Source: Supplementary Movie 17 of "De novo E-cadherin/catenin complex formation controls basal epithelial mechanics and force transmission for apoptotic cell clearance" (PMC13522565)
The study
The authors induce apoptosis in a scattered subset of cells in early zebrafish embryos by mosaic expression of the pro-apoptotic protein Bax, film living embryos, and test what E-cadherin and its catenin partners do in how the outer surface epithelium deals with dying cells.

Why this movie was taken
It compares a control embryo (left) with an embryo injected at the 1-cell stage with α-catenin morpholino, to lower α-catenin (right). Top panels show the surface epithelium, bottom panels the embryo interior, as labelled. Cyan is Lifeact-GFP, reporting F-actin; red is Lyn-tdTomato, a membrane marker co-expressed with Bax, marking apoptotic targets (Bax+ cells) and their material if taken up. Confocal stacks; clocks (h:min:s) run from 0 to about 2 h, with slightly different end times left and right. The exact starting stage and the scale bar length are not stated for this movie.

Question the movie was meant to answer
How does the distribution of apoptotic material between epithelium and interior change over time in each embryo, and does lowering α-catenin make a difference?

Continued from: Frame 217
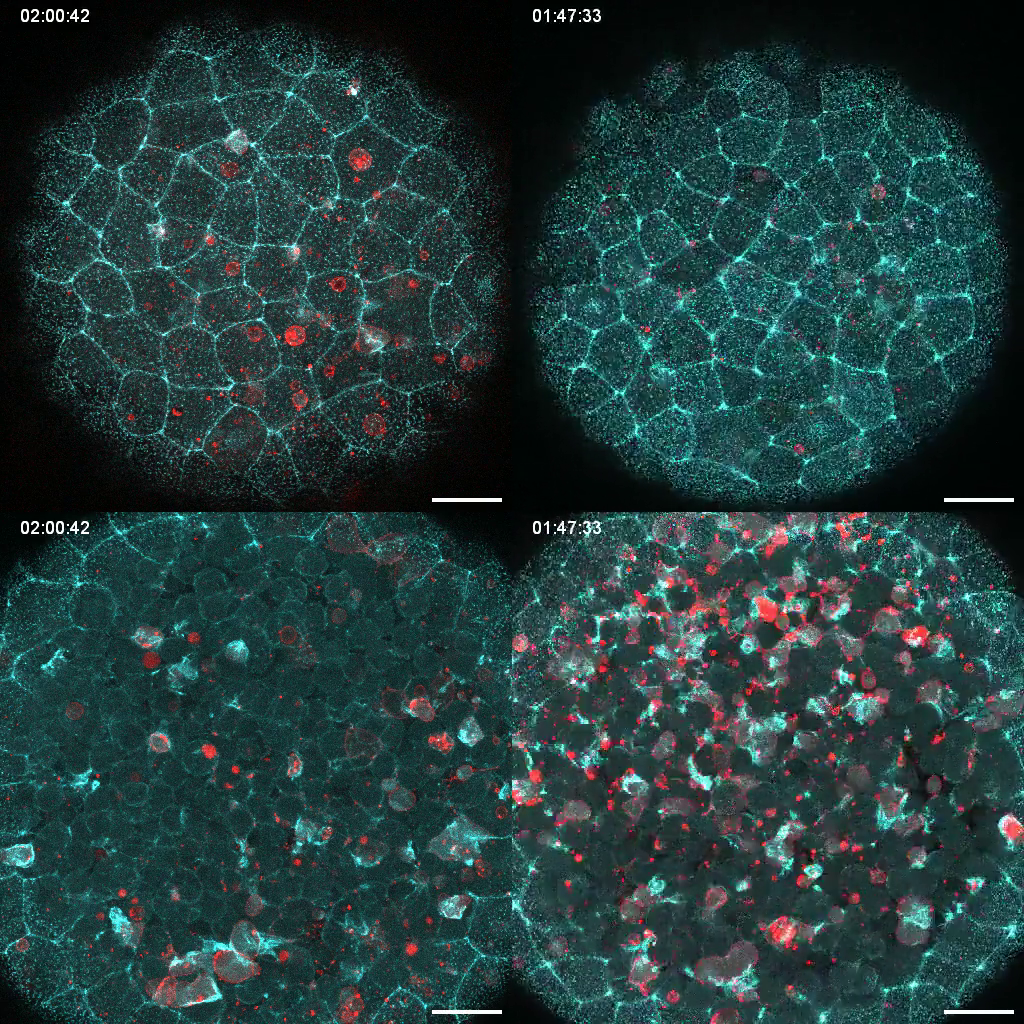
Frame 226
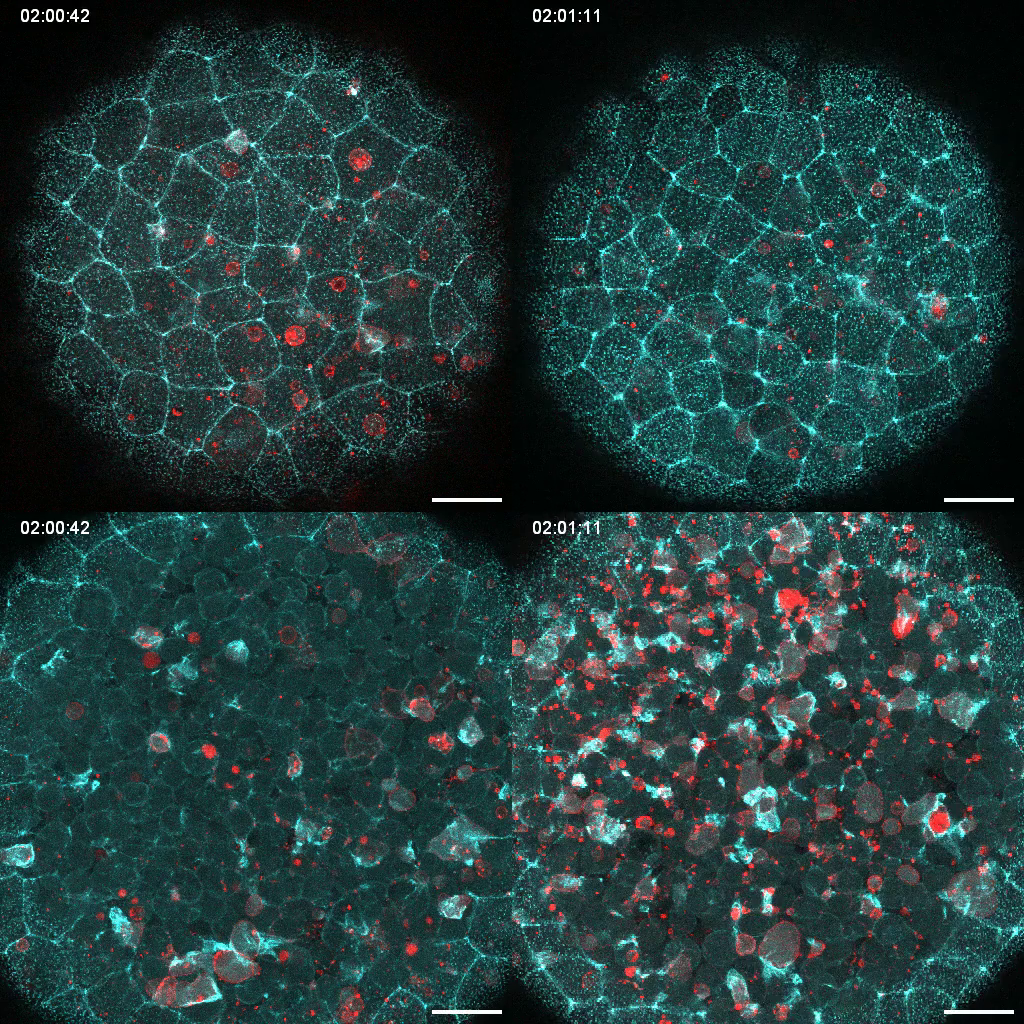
The α-catenin morphant ends with an interior full of dead material and only modest uptake by its epithelium, although that uptake is now rising. Since interior targets are plentiful, a shortage of them no longer explains the low share. Two rounded bodies persist within surface-cell outlines, each with a Lyn-tdTomato rim, and a third, compact one stays from about 115 min, as expected of retained phagosomes. Specks spread to several dozen, nearly as many as in the control, but few bodies are large. By detected area, the epithelium holds roughly 9% of the visible material, against nearly half in the control at its end.

The dense body near the margin moves about two body widths inward, with a clear step between 112 and 113.5 min that leaves F-actin behind on its outer side. It is mostly bare at 116.5 min, regains F-actin from about 118 min and is nearly ringed at 121 min. An epithelial spot lies over it from about 118 min and carries F-actin at the end, so this is probably one target spanning both levels. It may be a cup, but closure is not shown. The dense mass that had travelled toward the margin is no longer recognisable by 115 min.

Overall, lowering α-catenin appears to spare actin assembly and target movement while weakening productive uptake, probably at cup attachment or closure. One embryo per condition, with different death timing, cannot settle the mechanism.

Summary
The enveloping layer, the surface epithelium of the early zebrafish embryo, clears dying cells by engaging them with F-actin and taking them in. In the control, F-actin built around Bax+ targets within minutes. Apoptotic material accumulated in the epithelium from about 13 min, with several rounded bodies there by 46 min and many by 120 min. Most lacked an actin shell, as expected of closed phagosomes; one ringed body became bare within ten minutes. The interior kept targets throughout, so clearance was substantial but incomplete.

The α-catenin morphant began with fewer Bax+ bodies. Fragments spread from about 21 min, and by 83 min debris and F-actin patches crowded the interior. Its epithelium stayed continuous (a depth shift hid the borders at about 65 min). It showed only faint specks and passing spots over interior targets, between about 45 and 64 min, until a small rounded body appeared at 91 min. By 121 min it held a few rounded bodies and several dozen specks, still rising. Actin assembly and target movement persisted, so the weak step is probably productive uptake, at cup attachment or closure.

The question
In the control, apoptotic material went from almost entirely interior to shared between interior and epithelium: the epithelium's part of the detected Lyn-tdTomato area rose from a few percent to nearly half. In the morphant, material increased mainly in the interior, and the epithelium ended with roughly 9%. Lowering α-catenin therefore appears to reduce or delay uptake without abolishing it. The first frame and the two end frames (control 02:00:42, morphant 02:01:11) show this best; morphant 01:23:18 shows a crowded interior beneath a nearly empty epithelium.

The movie answers the distribution question clearly for these two embryos, but α-catenin's role only partly. There is one embryo per condition, death timing and load differ, depth and Lyn-tdTomato brightness drift, only limited depths are shown, and no knockdown measurement or rescue is shown.

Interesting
1. In the morphant, F-actin repeatedly gathers on the same targets and fades within minutes, and one surface spot followed its target across surface-cell borders. Cups may form but fail to hold. I am moderately confident of the turnover, but not of which cell owns the actin. Labelling actin only in the epithelium, with fast volumetric imaging, would test this; α-catenin lacking its actin-binding domain could then be tested for rescue.

2. One dense Bax+ body moves outward between 77 and 85 min, back by 91 min, outward again, then inward by 121 min, while epithelial borders nearby stay in place. F-actin lies behind it after the fast steps at 80 and 113.5 min. Pushing may persist without capture. Confidence is good that the movement is local, moderate to low that arms drive it. Tracking neighbours in three dimensions, and locally disrupting epithelial actin, would test this.

3. Several smooth Bax+ cells in the control stay largely free of F-actin while nearby shrunken bodies are engaged. Engagement may require a later death signal, such as exposed phosphatidylserine. Confidence is moderate for the pattern, low for the cause. Imaging annexin V or a caspase reporter alongside Lifeact would test the order.

